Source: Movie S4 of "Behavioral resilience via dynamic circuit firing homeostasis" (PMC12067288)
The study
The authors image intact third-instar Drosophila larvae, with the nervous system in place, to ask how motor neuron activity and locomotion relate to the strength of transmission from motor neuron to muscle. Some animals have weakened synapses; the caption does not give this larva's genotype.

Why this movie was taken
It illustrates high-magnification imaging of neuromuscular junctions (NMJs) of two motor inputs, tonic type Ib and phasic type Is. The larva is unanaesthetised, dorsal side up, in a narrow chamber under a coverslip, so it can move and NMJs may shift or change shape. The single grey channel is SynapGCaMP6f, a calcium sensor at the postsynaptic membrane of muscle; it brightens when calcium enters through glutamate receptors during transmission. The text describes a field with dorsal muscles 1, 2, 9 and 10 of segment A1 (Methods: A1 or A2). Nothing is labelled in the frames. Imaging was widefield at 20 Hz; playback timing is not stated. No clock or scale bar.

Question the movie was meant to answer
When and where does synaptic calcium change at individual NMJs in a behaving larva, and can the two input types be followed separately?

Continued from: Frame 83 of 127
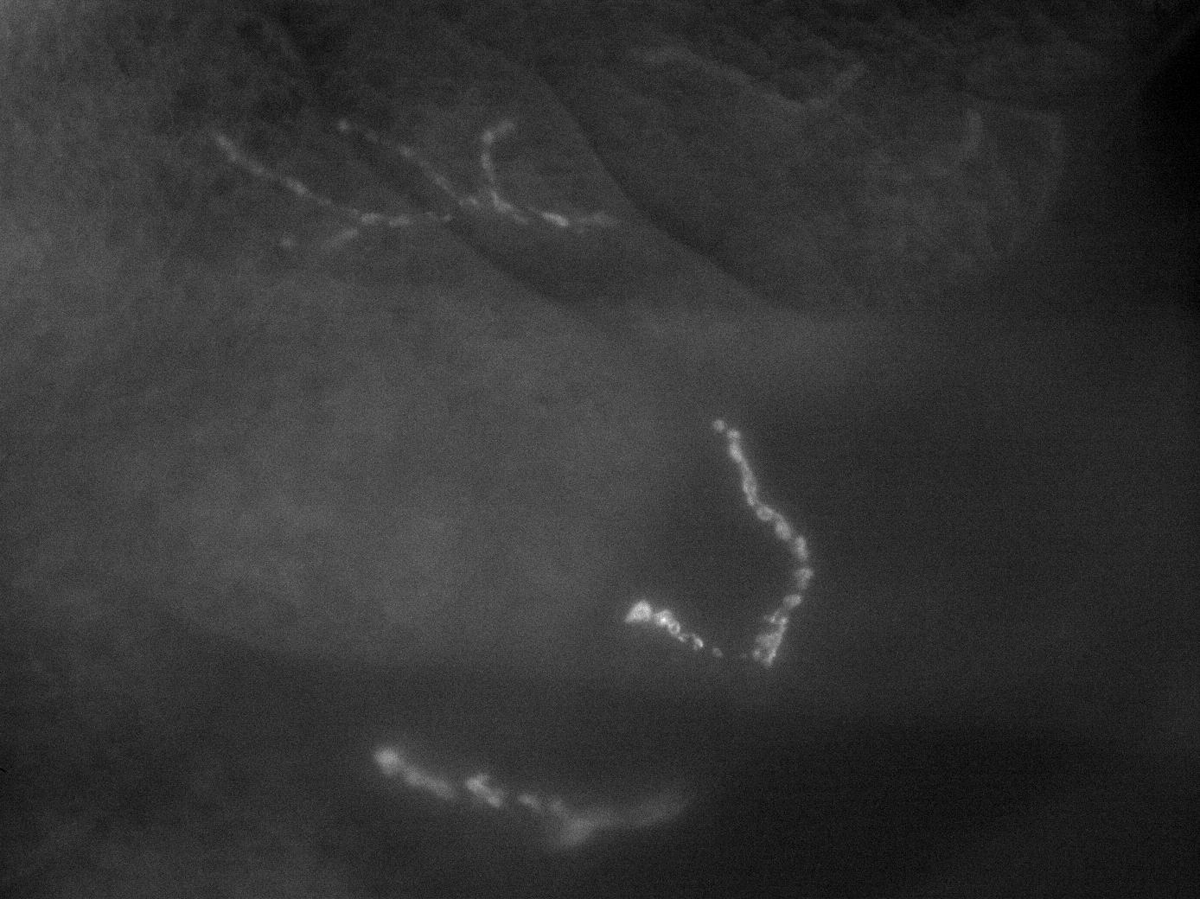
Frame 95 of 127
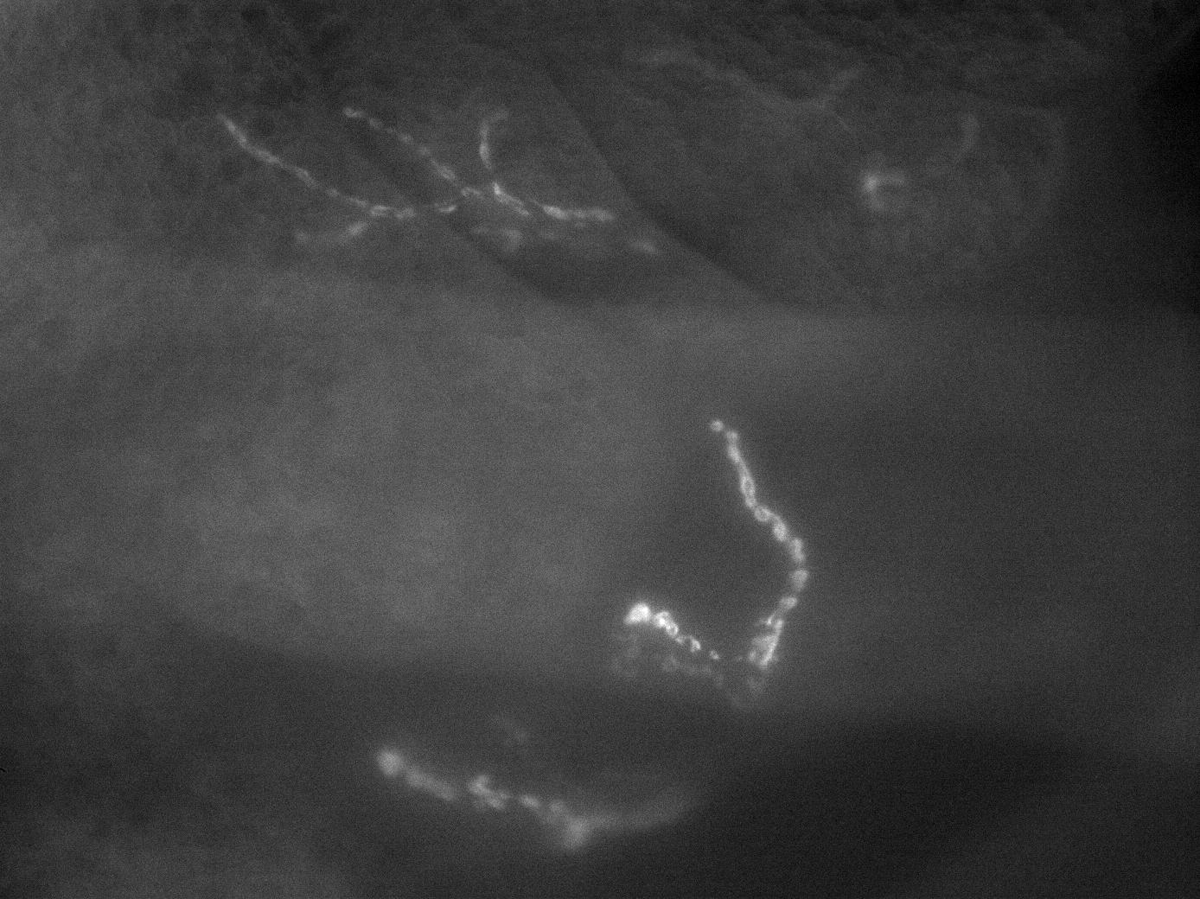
A second input, very probably the phasic Is neuron, is now firing in brief repeated episodes on top of sustained tonic drive. Faint small boutons light up together beside the curved chain's partner, beneath the fine arbor, near the lowest arbor and in a compact cluster on the upper muscle farther along. Three episodes follow about five frames apart, each rising within a frame or two at all four places and partly fading before the next; the boutons are bright now. Such matched timing across separate muscles suggests one branching axon; in other work, a single dorsal Is neuron supplies many dorsal muscles, including 1, 2, 9 and 10 (PMC6994239). The dimness fits smaller boutons facing thinner, sensor-poor membrane.

The chain and its partner stay bright through these flashes, so defocus is unlikely, and adjacent inputs can be told apart by timing as well as form. The fine arbor switched on just before the first flash and fluctuates out of step with the small boutons, keeping much of its signal when they fade. It is therefore more likely Ib, with separate Is boutons beneath it. The muscles barely move, so these bursts produce no obvious shortening here.

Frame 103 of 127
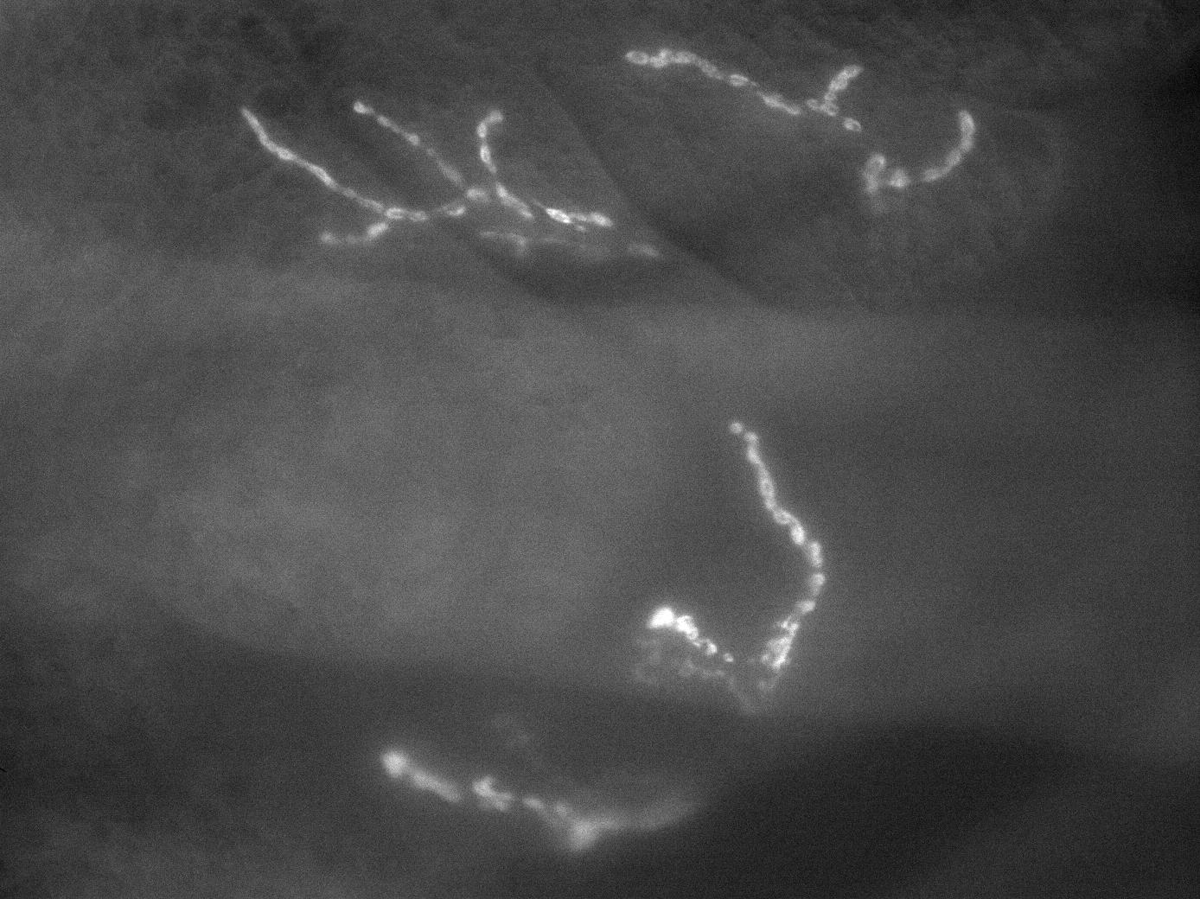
The last silent input now rejoins: the upper thick-beaded arbor switches on abruptly, its straight chain, side branch and hooked end together. One axon resuming fire, probably a tonic Ib neuron, explains this synchrony. The nearby muscle edges and other junctions do not shift at that instant, so focus is an unlikely cause and its earlier quiet was probably real silence. The hooked end begins where the compact cluster flashed earlier, so I cannot cleanly separate Ib from Is boutons there.

The fine arbor brightens further, while the presumed Is boutons beside the partner and beneath the fine arbor stay active. Tonic and phasic drive therefore overlap across the visible muscles.

Movement speeds up after the upper arbor joins. The partner's tip advances toward the chain's corner, and the fine arbor's far end moves inward while its opposite end barely moves. This resembles the earlier compression, so the muscles are probably shortening again; pull from neighbours could contribute. The timing suggests that combined drive raises force, but does not prove it.

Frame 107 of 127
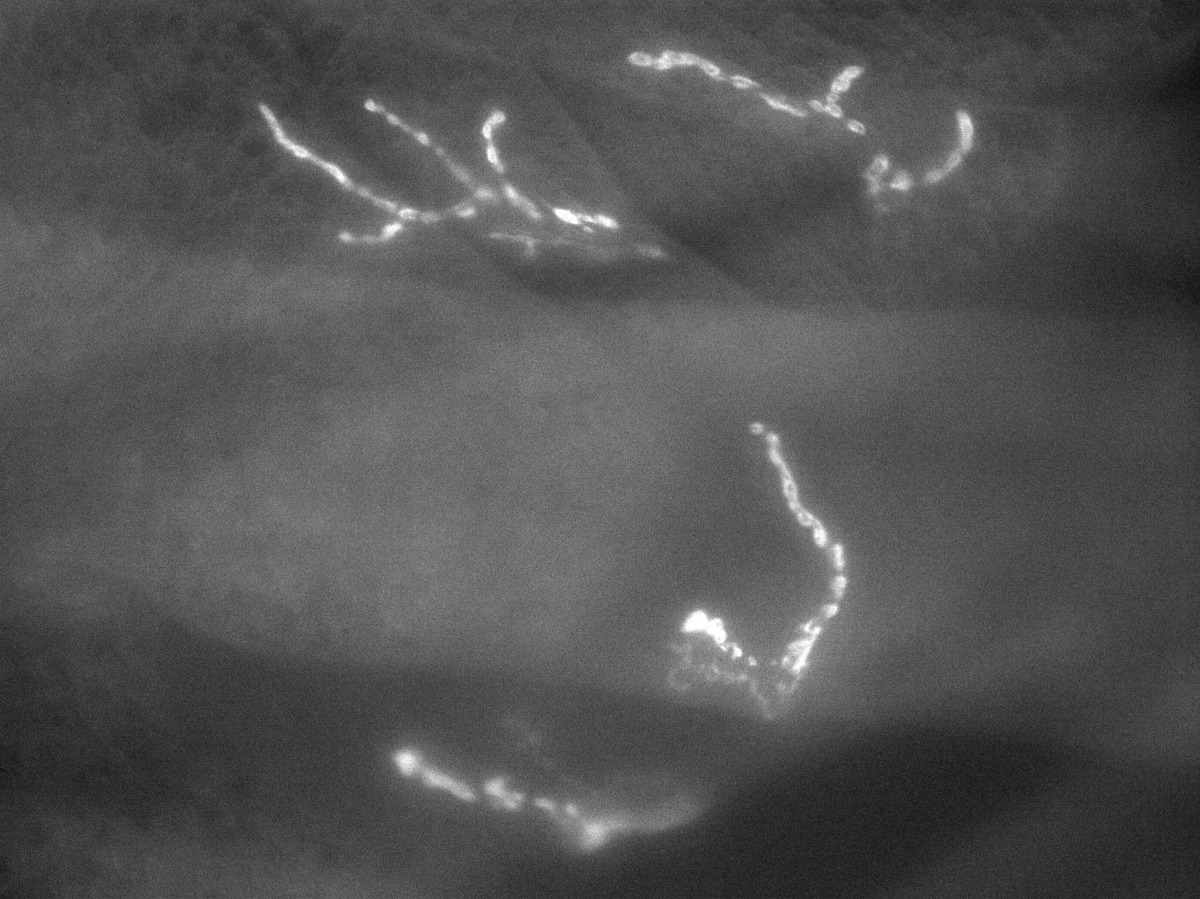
The muscles are now shortening more clearly, with tonic and presumed phasic drive both sustained. The partner's tip advances steadily and farther than the chain's corner, closing the gap between them by roughly a tenth. The fine arbor compresses less, by only a few percent, and the upper arbor's two ends draw together by 1 to 2%. Convergence on more than one muscle fits active contraction better than drift, although tilt could add to it. The lowest arbor keeps its length and is simply carried along, and the whole curved chain is carried too, so much of this movement is translation, probably from contraction or pull elsewhere in the muscles or body wall.

No input drops out. The fine, upper and lowest arbors brighten further and the chain's base gains a little, from continued calcium entry or from boutons crowding together; the partner's end boutons are now at the camera's limit, so their true rise cannot be read. The presumed Is boutons stay lit and strengthen rather than flashing. They form a clearer faint strand bridging the partner and the chain's base, so Is and Ib axons probably reach this muscle at about the same place. Sharper focus may help reveal it.

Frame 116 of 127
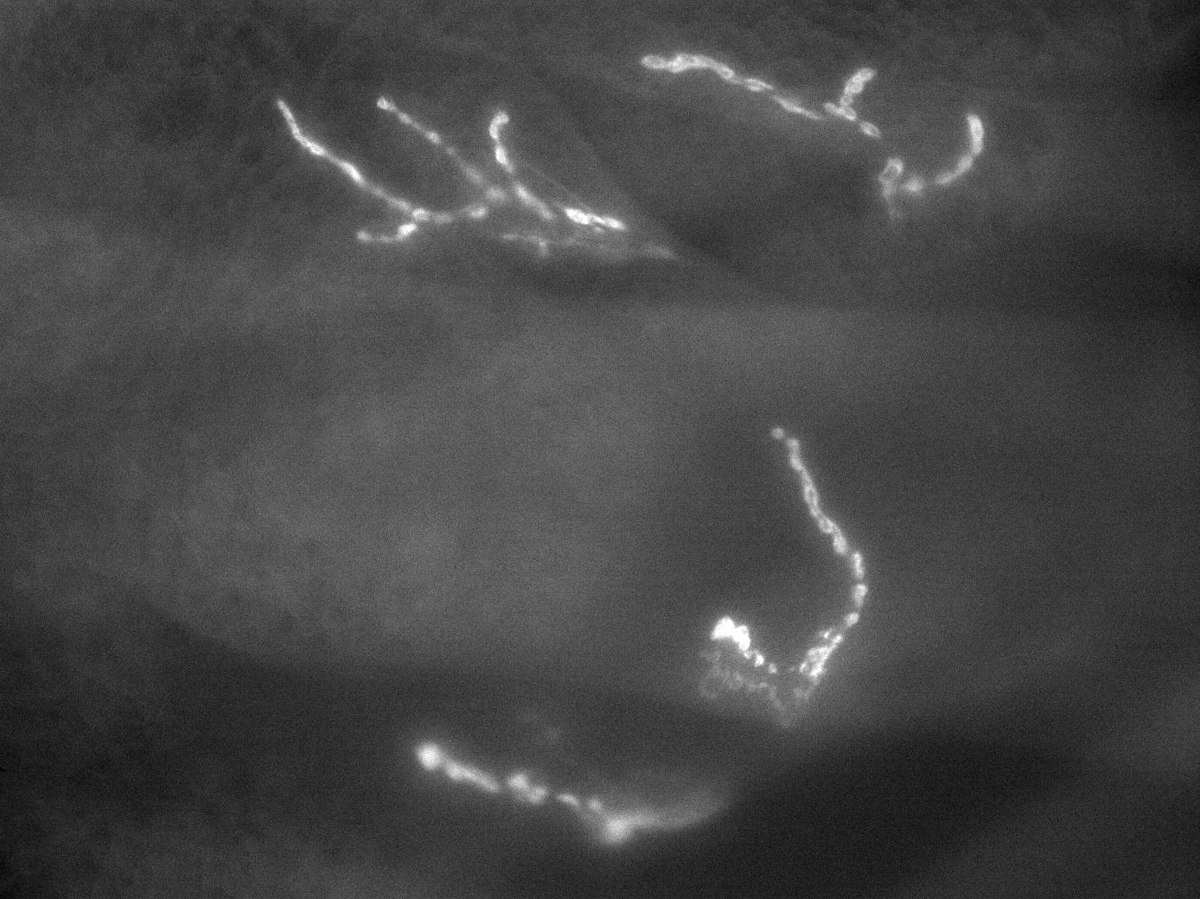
The muscles finish this bout of shortening and then hold, while most motor drive continues. Early in the interval the partner's tip again gains on the chain's corner, closing the gap by nearly another tenth, and the fine arbor's far end moves inward faster than its near end. Both movements then slow almost to a stop. Force has probably come into balance with the load from neighbouring muscles, cuticle and coverslip. The lowest arbor is still carried along at constant length, so pull from elsewhere also contributes.

No input drops out: the partner's end boutons and the upper arbor remain bright, and the presumed Is boutons stay lit beside the partner and beneath the fine arbor, easing only slightly at the end.

The diffuse glow over the curved chain's muscle begins to fall once shortening has slowed, losing about a fifth. The chain looks dimmer mainly because of this: measured above its surroundings it hardly changes, and its bouton rims stay crisp, so slower firing is not shown. Because the junctions hold while the glow drops, a general loss of light is unlikely. Calcium falling throughout the fibre, or less out-of-focus signal behind the boutons, would fit, but these frames cannot separate the two.

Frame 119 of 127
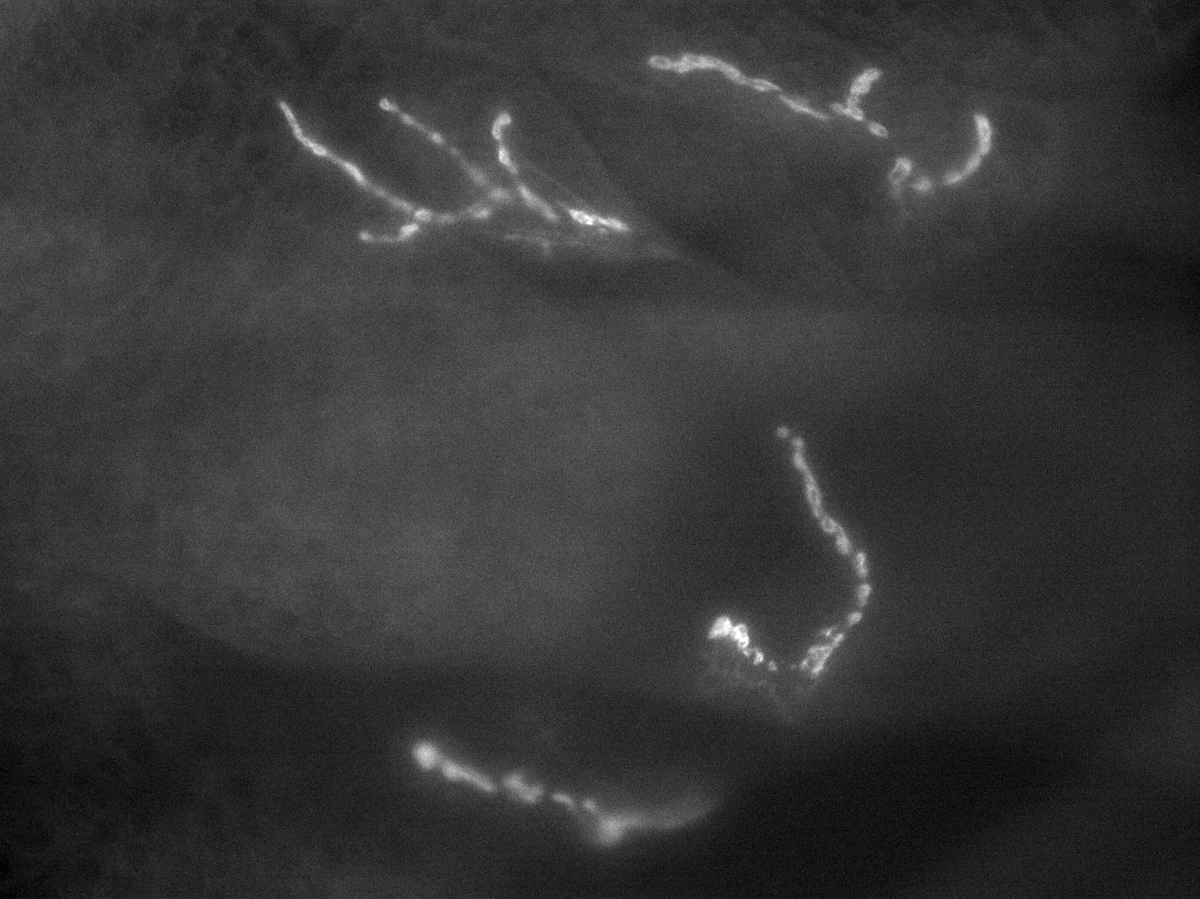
The presumed phasic Is neuron now probably stops or slows first, while tonic drive winds down more slowly and shortening has ended. The small boutons beside the curved chain's partner lose more than half their signal within a few frames, and the fainter strand beneath the fine arbor and the spot near the lowest arbor fade with them, as expected if one axon supplying all three falls silent. Over the same frames the chain, fine, upper and lowest arbors lose only about 10 to 20% and keep crisp rims, so defocus is unlikely to explain the Is loss.

The diffuse glow over the chain's muscle drops by about a third, faster than the tonic arbors. This would fit calcium in the whole fibre falling as phasic drive ends, though out-of-focus light could contribute.

The partner's tip and the chain's corner have only just begun to separate, by about 2%, so the balance of forces seen earlier is starting to break. Fading Is drive may have lowered force, but these events overlap too closely to show cause. The upper arbor and the chain move one way, the lowest arbor drifts the opposite way and the fine arbor barely moves, so unequal pull from neighbouring muscles probably contributes.

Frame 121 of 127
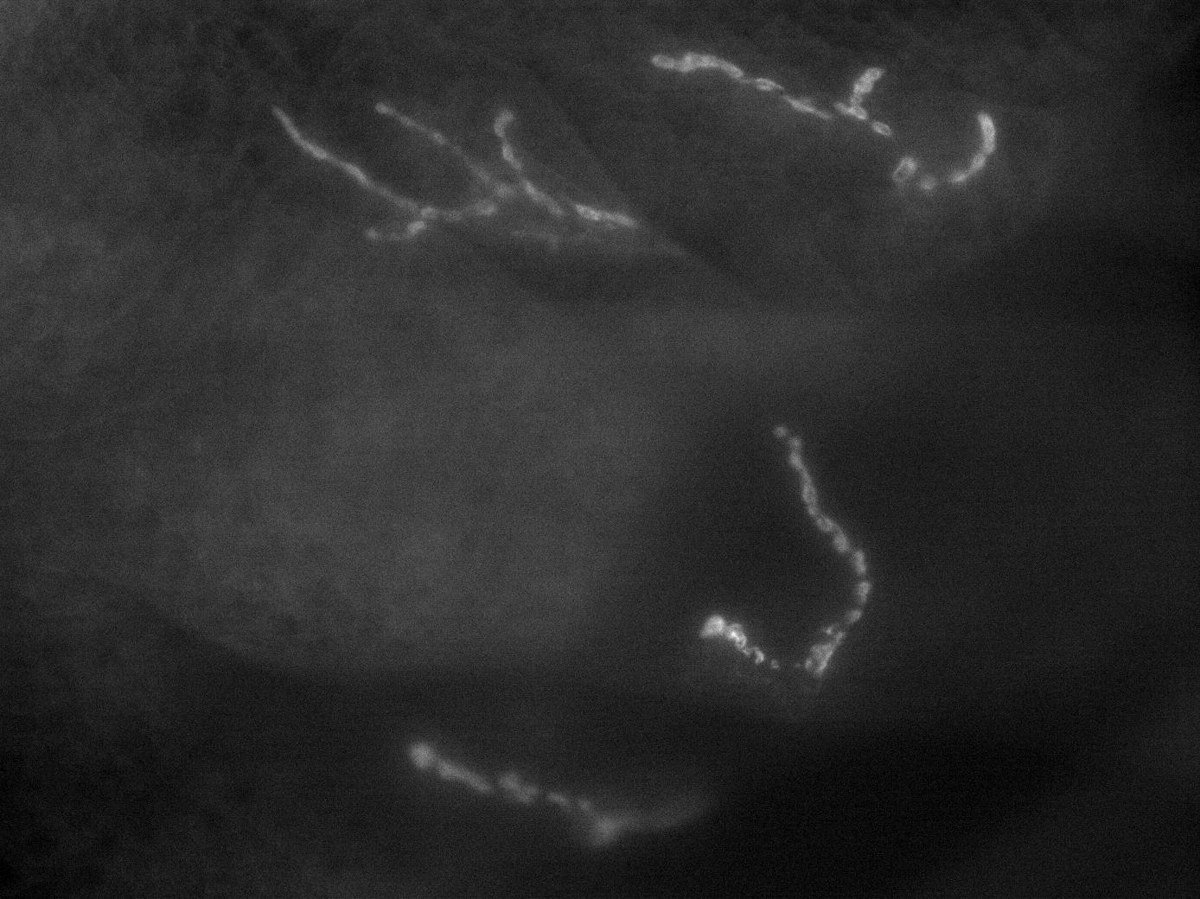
The motor drive keeps winding down, and the fibres are now lengthening. The gap between the curved chain's corner and its partner's tip widens by about 10% within two frames, and the fine arbor's two ends begin to move apart, by only 1 to 3% so far. Opposite movement of two points on one muscle fits stretch better than drift, so falling active force probably lets elastic recoil and neighbouring muscles extend these fibres, although tilt could add to it. The upper arbor mostly shifts as a unit, and the lowest is carried the other way.

The presumed Is boutons beside the partner nearly vanish, and the faint signal beneath the upper arbor's hook weakens too, supporting one axon falling silent across muscles. The fine arbor loses about half its signal and the chain and lowest arbor dim with it, as when calcium clearance outpaces entry. The upper arbor and chain keep crisp rims, so defocus is not the general cause, though the haze also darkens. The partner's end boutons remain brightest, perhaps reflecting stronger synapses or residual calcium, so complete tonic silence is not established.

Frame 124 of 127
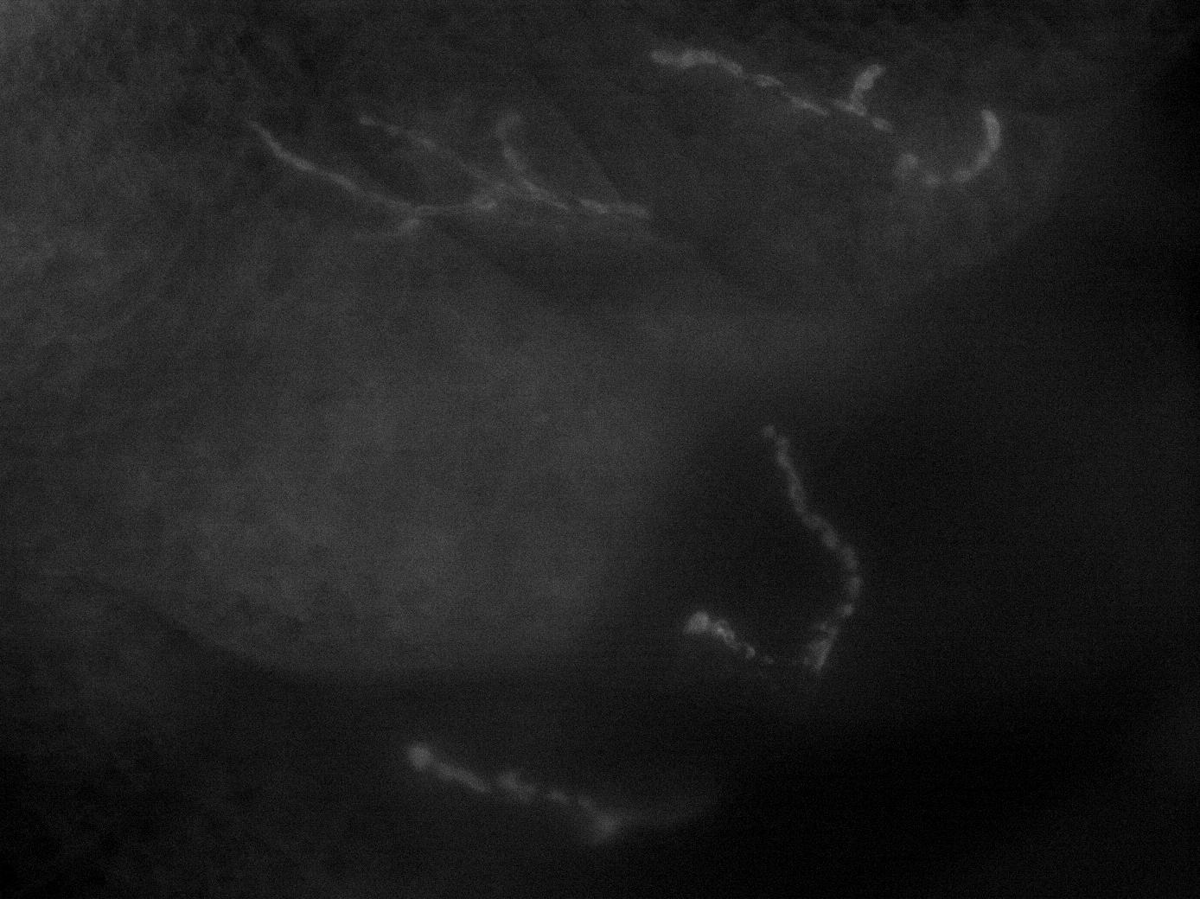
Tonic transmission is now collapsing across the field, and the muscles keep lengthening as it goes. The chain, its partner, and the fine, upper and lowest arbors all dim step by step with no re-brightening, as expected if most Ib axons have stopped or nearly stopped firing and calcium is being cleared. The partner's end boutons, brightest before, fall steeply too, so their lead was probably mostly residual calcium or a stronger synapse rather than continued full drive. The junctions lose more than half their signal over most of the field, while the diffuse glow over the chain's muscle loses a third to nearly a half and the haze elsewhere less, so general light loss explains only part of this; softer rims on the upper arbor suggest defocus adds to its decline.

The gap between the partner's tip and the chain's corner widens by another tenth, with the corner nearly fixed, but slows toward the end. The fine arbor's muscle now lengthens fastest: its ends move apart by 6 to 8% and its main branch straightens. The lowest arbor keeps its length. Such uneven stretch fits relaxing fibres being extended by elastic recoil or by neighbouring muscles. The presumed Is boutons show no clear return.

